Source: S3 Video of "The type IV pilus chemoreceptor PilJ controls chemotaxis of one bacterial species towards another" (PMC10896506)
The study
The authors ask whether the Pil-Chp system, a putative chemosensory pathway linked to type IV pili, lets the bacterium Pseudomonas aeruginosa respond to peptides secreted by Staphylococcus aureus. Type IV pili extend, attach and retract, pulling cells along a surface (twitching motility). They delete or alter parts of the pathway and film live cells growing between a glass coverslip and an agarose pad.

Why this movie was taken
It shows P. aeruginosa lacking chpB, in monoculture (no S. aureus present). ChpB is the enzyme predicted to remove methyl groups from PilJ, the putative receptor of the pathway. Wild type and other mutants were filmed in the same way, alone and with S. aureus. Single panel, phase contrast, 100x objective, no fluorescent marker; bacteria appear dark. Images were taken every 1 s and every 40th is shown, so frames are 40 s apart. The printed clock runs from 3:00:00 to 5:00:00 (h:min:s after inoculation). Scale bar 10 µm.

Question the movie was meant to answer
How do cells lacking ChpB grow, arrange themselves and move over time when no other species is present?

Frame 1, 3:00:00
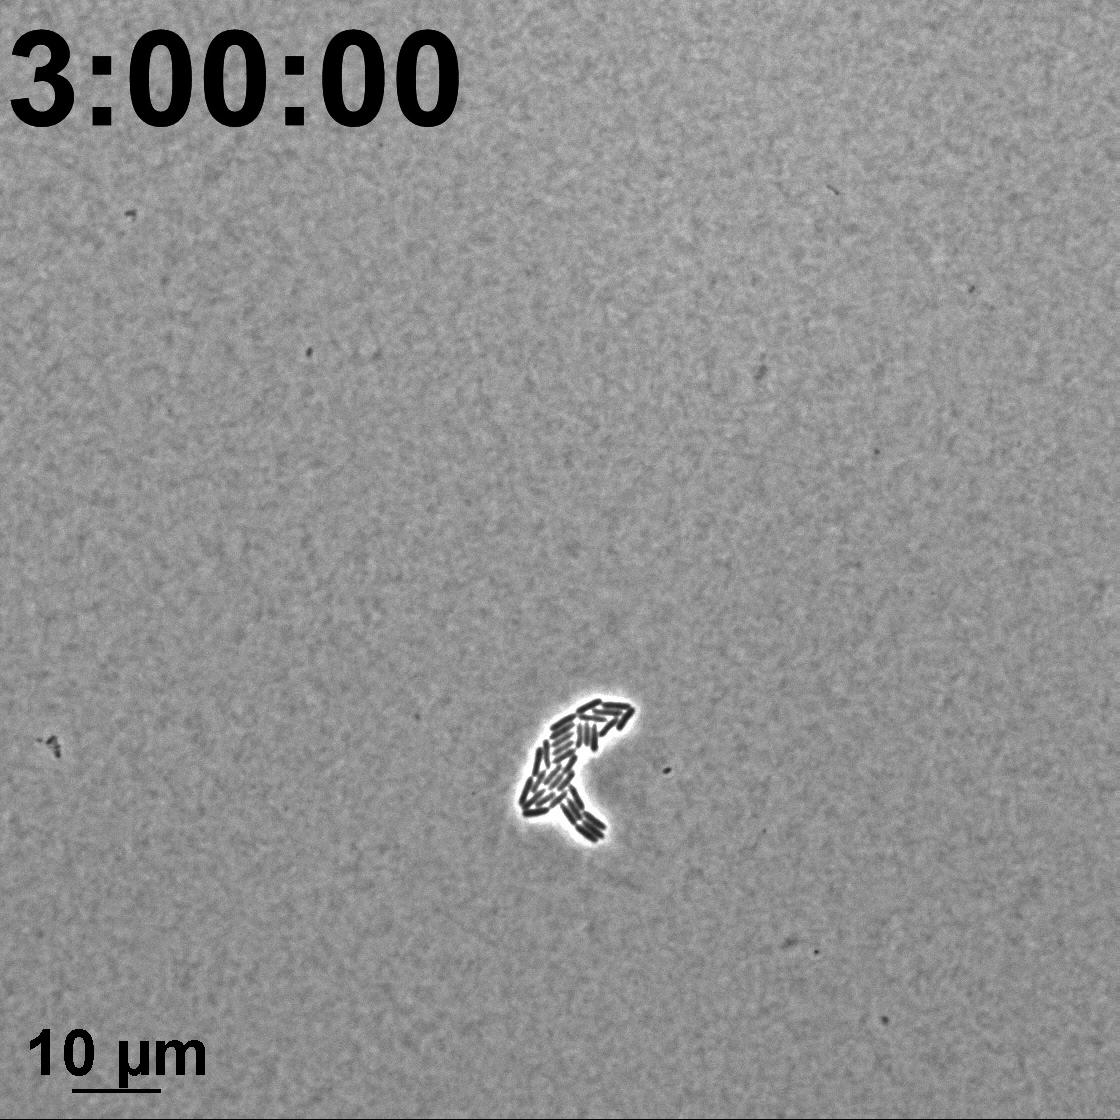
A small microcolony of *P. aeruginosa* lacking ChpB is growing as a single layer between glass and agarose, probably descended from one or a few founders. Thirty-two rods, each about 2-3 µm long, lie side by side in short aligned stacks that meet at angles. This is the pattern expected when rods elongate, divide and push their daughters into line. The curved cluster with a side branch shows that the cells have not simply packed into a compact disc, perhaps because pili or buckling shifted them earlier.

In wild type, type IV pili are extended by the motor PilB and retracted mainly by PilT. The Pil-Chp system tunes this activity: PilJ is thought to sense input and control the kinase ChpA, which signals through PilG and PilH and also affects cAMP. The methyltransferase PilK and ChpB are predicted to adjust PilJ's methylation, as in other chemosensory systems, where this resets sensitivity [PMC12632253]. Without ChpB, PilJ should stay more methylated, probably biasing signalling upward.

With no *S. aureus* present, the movie tests the mutant's baseline: does it stay grouped, or leave without an interspecies cue? At this moment every visible cell is in the cluster, with no lone explorers. One frame cannot show whether the cells are twitching.

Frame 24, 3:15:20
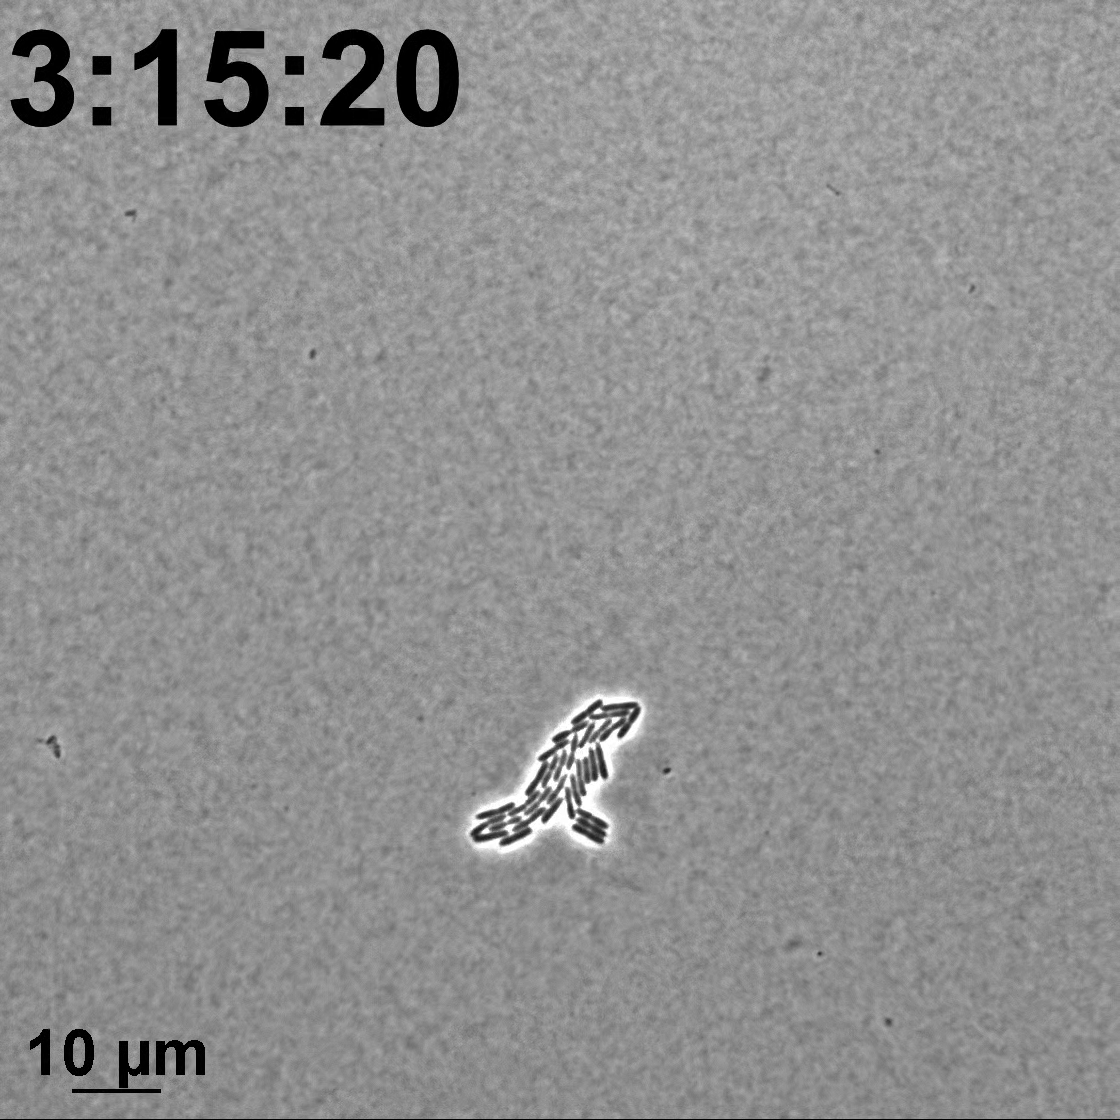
The mutant cells are now rearranging actively while staying in contact, and this is probably twitching on top of growth. For about the first five minutes the cluster barely changes shape. By 3:08 rods at its lower corner have slid outward as a new arm, which widens into a raft of aligned cells about 6 µm beyond the old edge by 3:15:20. Rods in the middle, stacked across the cluster at first, have turned along its length, and another side-by-side group now lines the inner flank.

In 160 s, growth of a cluster this small should add only about a micrometre of length, so the arm's abrupt start suggests pilus retraction pulling cells along, although sudden release of growth pressure could contribute. Movement is uneven: the upper tip and older side branch stay nearly in place.

No cell has left alone. So without ChpB and without *S. aureus*, cells appear motile, but so far they move as neighbours, perhaps held by cell-cell adhesion or pilus contacts.

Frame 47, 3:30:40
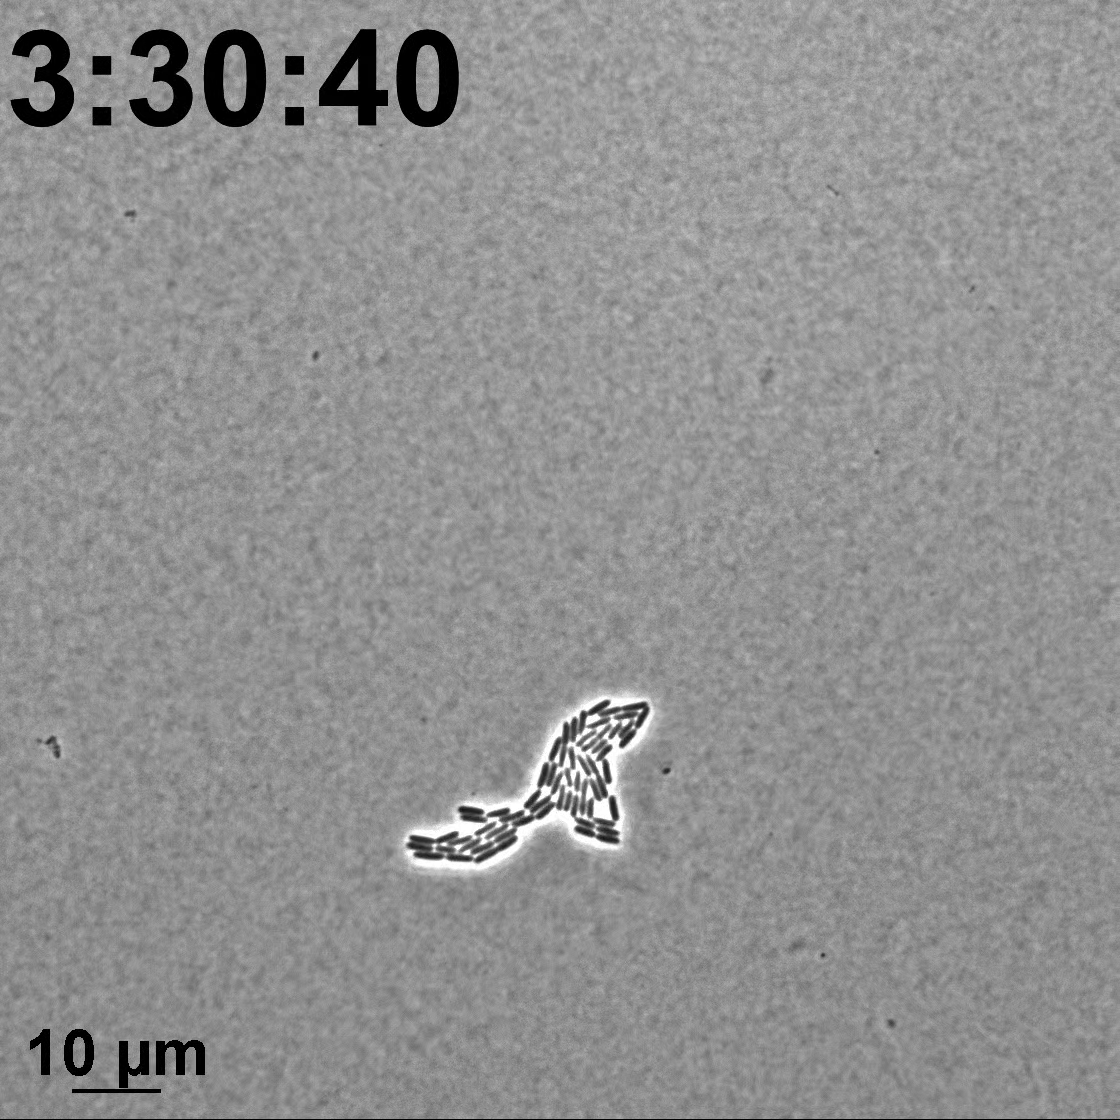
The mutant's leading arm advances in a burst and then stalls, which fits pilus pulling better than steady growth pressure. Its tip moves about 6 µm in the first five minutes, some 2.5 µm of it in a single 40 s step at 3:19:20, when one rod runs out end-to-end ahead of the arm and a neighbour draws alongside by 3:20:00. It creeps a little further by 3:22:40, then nearly stops, although growth should push continuously. As the arm extends, its rods line up lengthwise and slide past one another, leaving a neck only one to three cells wide. Such stretching suggests that tip cells pull on neighbours that stay attached, though the pili cannot be seen here.

After the stall, the arm thickens again and a pair of rods splays from its side by 3:30:40, probably through growth, division and local twitching. In the main body, rods fan out and fill much of the notch beside the older branch, while the opposite tip hardly moves.

The colony now holds about sixty cells, roughly twice the starting number, all still connected. Without *S. aureus*, the mutant so far spreads as a raft, with no lone cells.

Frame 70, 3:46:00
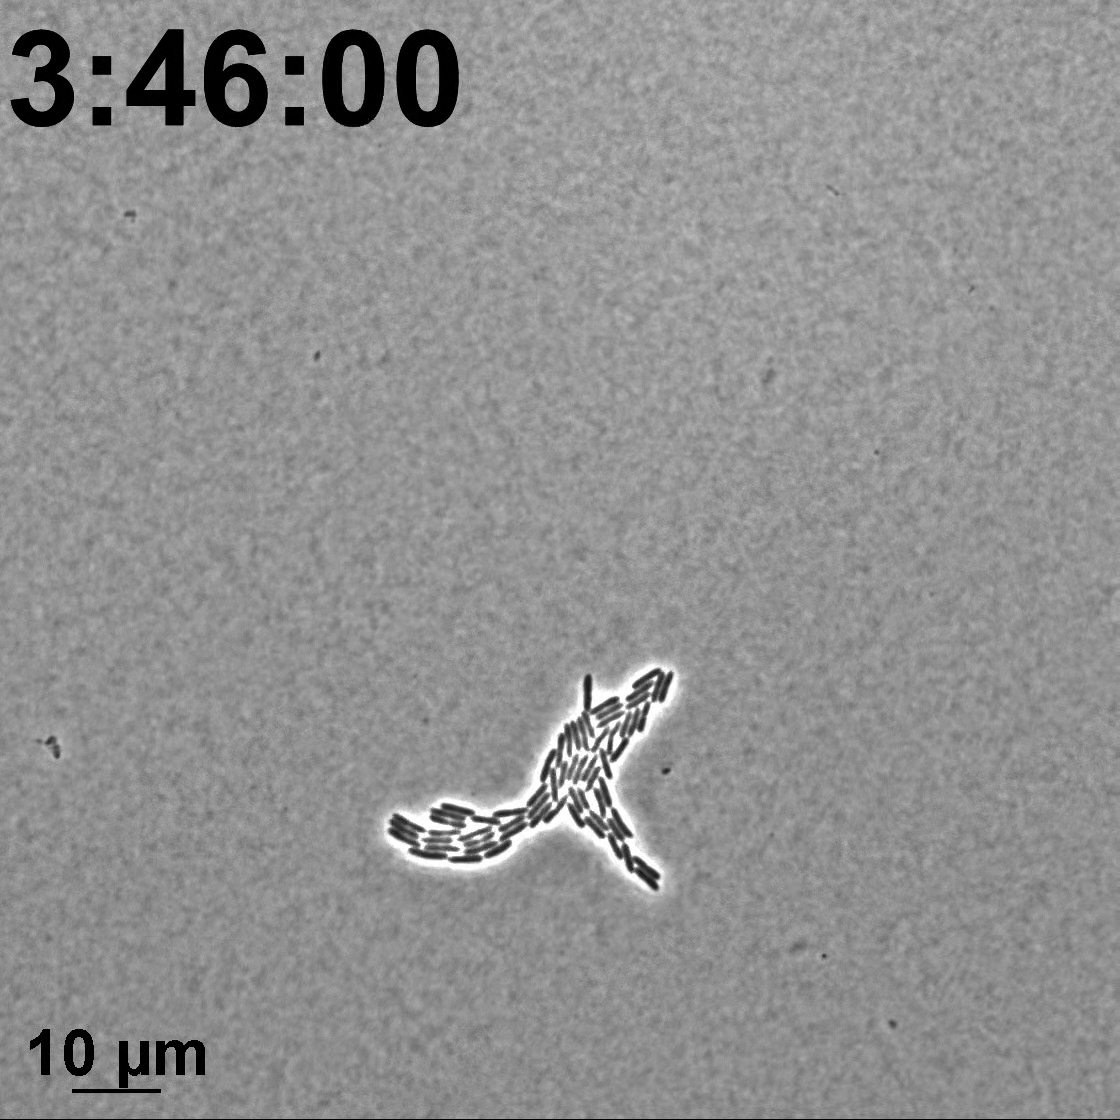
The mutant cells now push or pull out from several edges in turn, so the parts that had stood still were not incapable of moving. The older side branch reorganises from crosswise stacks into a narrow file, its tip jumping about 3 µm by 3:38:40, pausing, then advancing a similar distance after 3:43:20. The opposite tip makes its own jump of 2-3 µm between 3:40:40 and 3:43:20. These separate, stop-start steps are hard to explain by steady growth alone. They fit local pilus retraction, although growth pressure released as jammed rods realign could also produce them.

A single rod slides out from the upper flank by 3:36:00, then stays there for ten minutes with its rear pole against its neighbours, perhaps held by adhesion or lacking productive pilus pulls. The first arm moves little until its tip curves outward late on.

Continued growth and division add cells, but they spread into a three-armed raft. Without *S. aureus*, no cell has yet fully detached.

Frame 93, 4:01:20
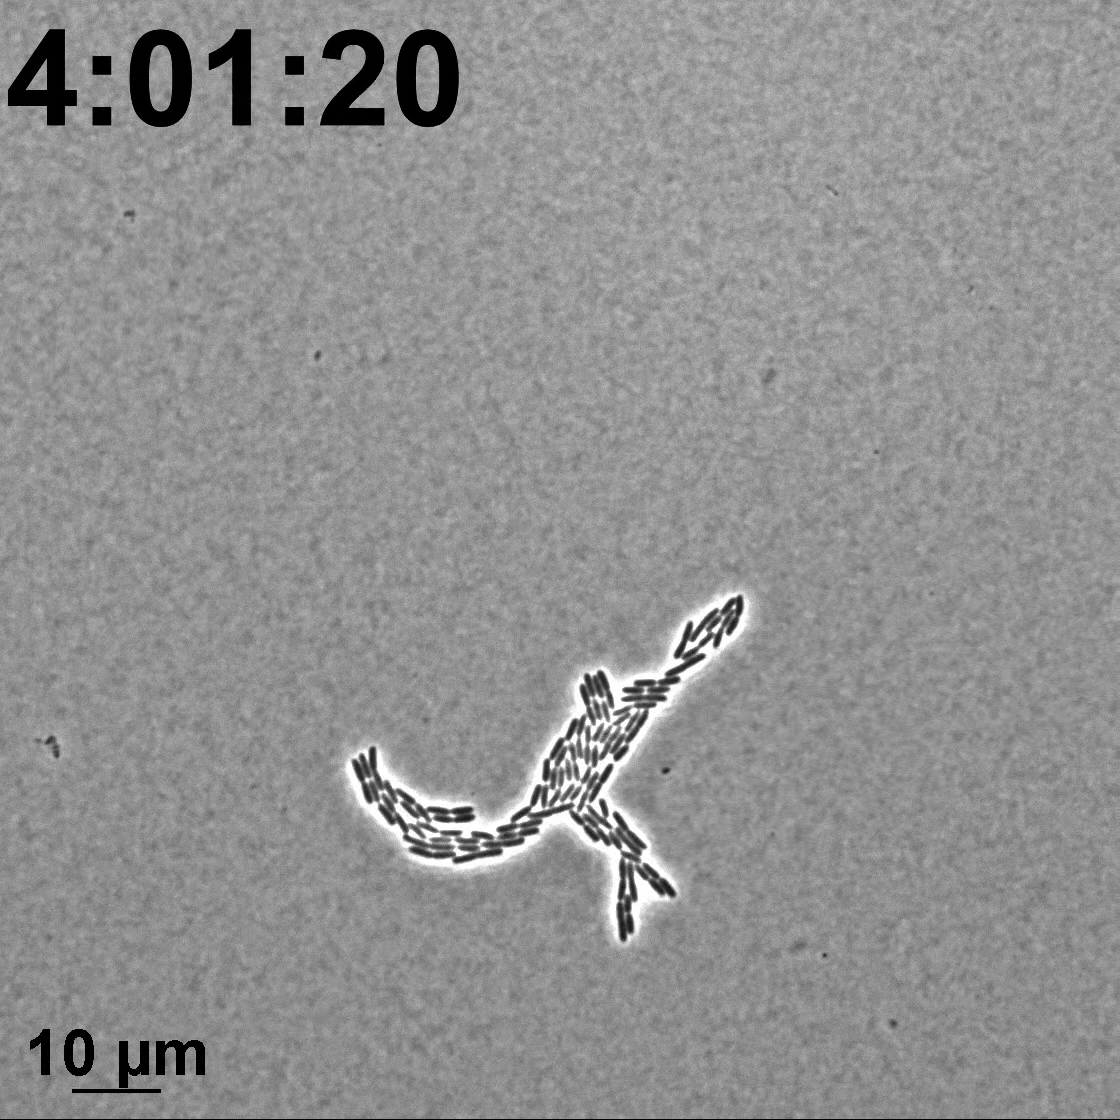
The *chpB* mutant cells now pull hard enough to stretch the raft to breaking point, but the gaps close again. The upper tip cells advance about 9 µm by 3:51:20, when a packet of roughly half a dozen rods appears separated from the colony. By 3:52:40 a rod bridges the gap, and the packet then nearly stalls. The first arm's tip swings out 8-9 µm between 3:53:20 and 3:56:00, about half of it in one 40 s step. Its base thins to an apparent break at 3:57:20, then refills after 3:59:20 and is joined again by 4:00:00. Such lunges exceed what elongation alone should supply, strengthening the case for twitching.

Rejoining may reflect trailing cells following, pili gripping neighbours or growth filling gaps. The bright phase halo prevents certainty that every contact was lost. The older side branch also forks as a narrow spur moves out between 3:57:20 and 3:58:00. The once-isolated flank rod gains side-by-side companions, while another rod protruding from the inner flank is reabsorbed. Without *S. aureus*, these cells explore mainly in groups, with no lasting solitary escape.

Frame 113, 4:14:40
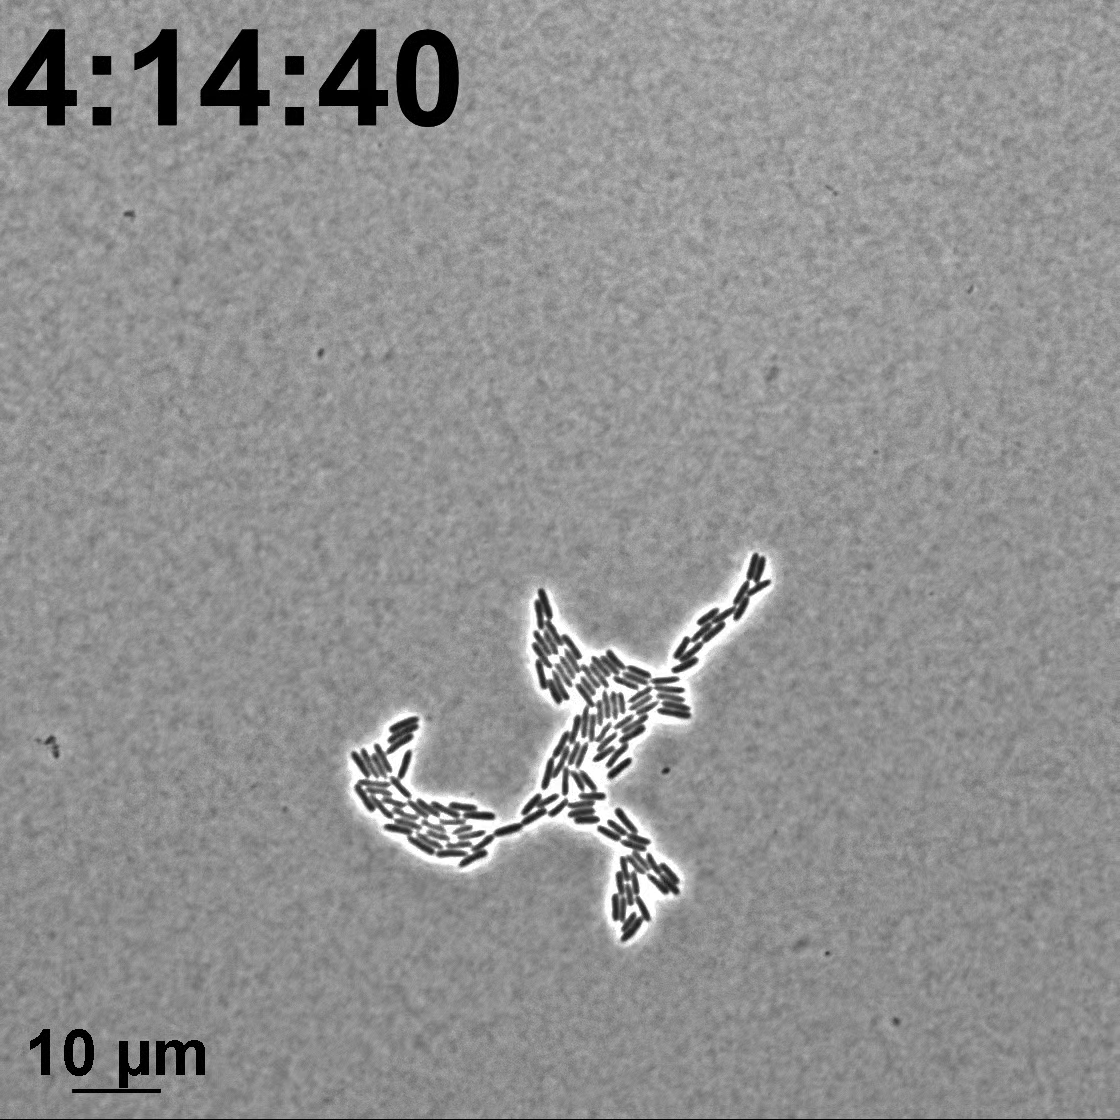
The mutant cells have turned a quiet flank into a fourth arm, so sites of outward movement keep changing within the colony. The side-by-side group that grew around the once-isolated flank rod barely moves until 4:06:00, then turns and spreads over the flank by 4:10:00. Its tip advances about 7 µm between 4:12:40 and 4:14:40. The earlier pause was therefore not a lasting motility defect. Pilus retraction probably drives the lunge, perhaps after growth loosened or realigned the packed rods.

The same tension seems to thin the colony elsewhere. The curved first arm narrows at its base, appears separated at 4:12:40, and is joined again by a single file two minutes later. The upper packet shows a similar brief gap, then strings out as its tip advances about 3 µm. Gaps also open in the main body, while the forked branch mostly thickens in place, as growth would predict. Without *S. aureus*, cells still travel in groups, with no lone explorers.

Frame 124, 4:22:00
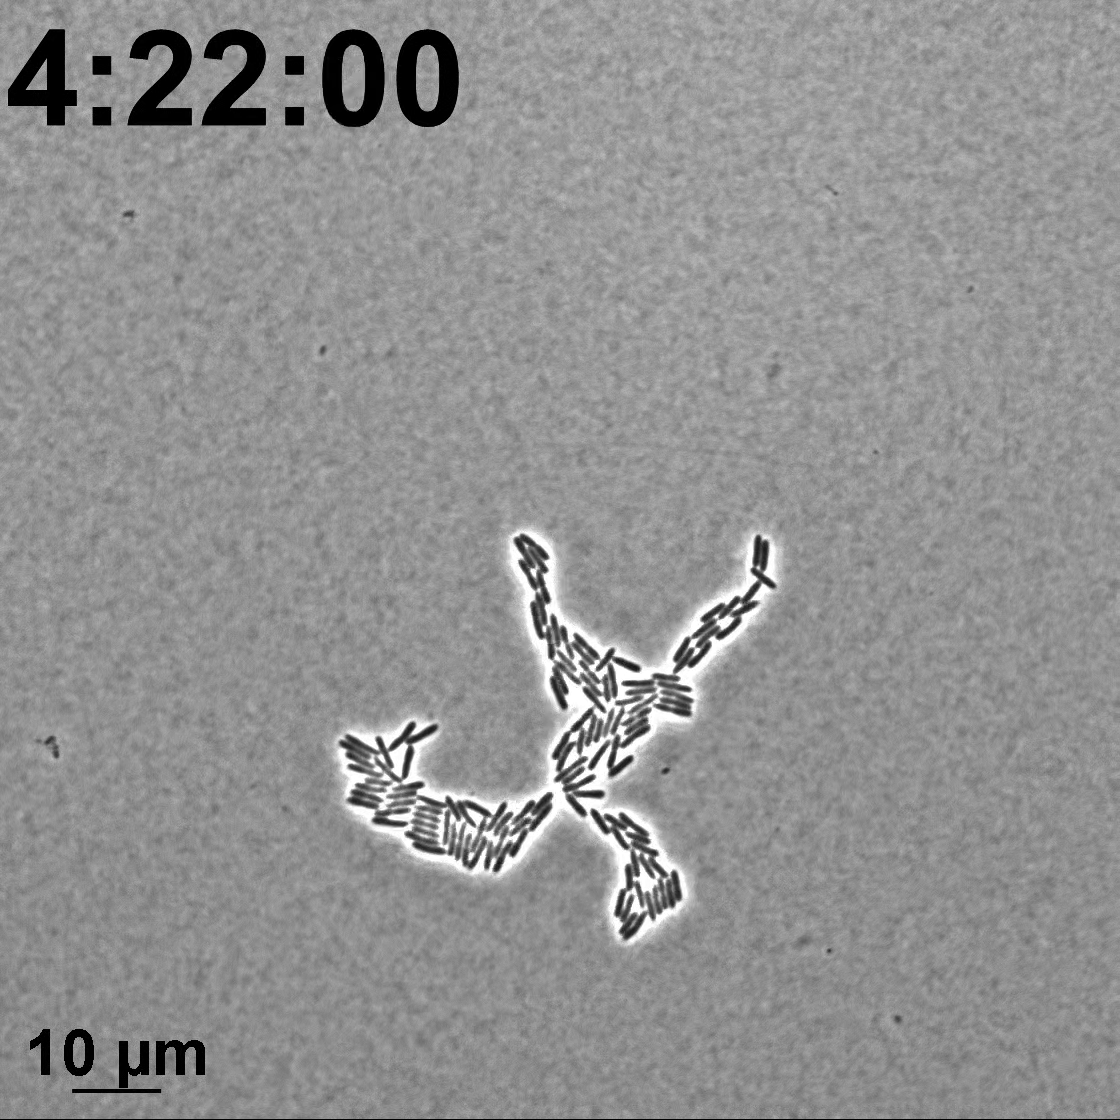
The *chpB* mutant cells now break contacts and remake them within a minute or two. The forked branch appears cut off at 4:16:00 but is rejoined by 4:17:20, just as the first arm separates at its base. A few rods then enter that gap, and at 4:19:20 one lies apart from both sides, the clearest solitary cell so far. By 4:20:40 a group of rods spans the gap, and by 4:22:00 the bridge is several cells thick.

Elongation could not fill this space so fast, so twitching probably drives the refilling. Pili span micrometres, so cells may be hauling on neighbours across the gap, though chance reversals could do the same. Many arm rods have meanwhile turned from lengthwise to crosswise, stacking side by side.

The fourth arm advances about 6 µm in two main steps and narrows as rods line up along it, while the upper-body cells loosen around a temporary hole. Without *S. aureus*, separation occurs but does not last.

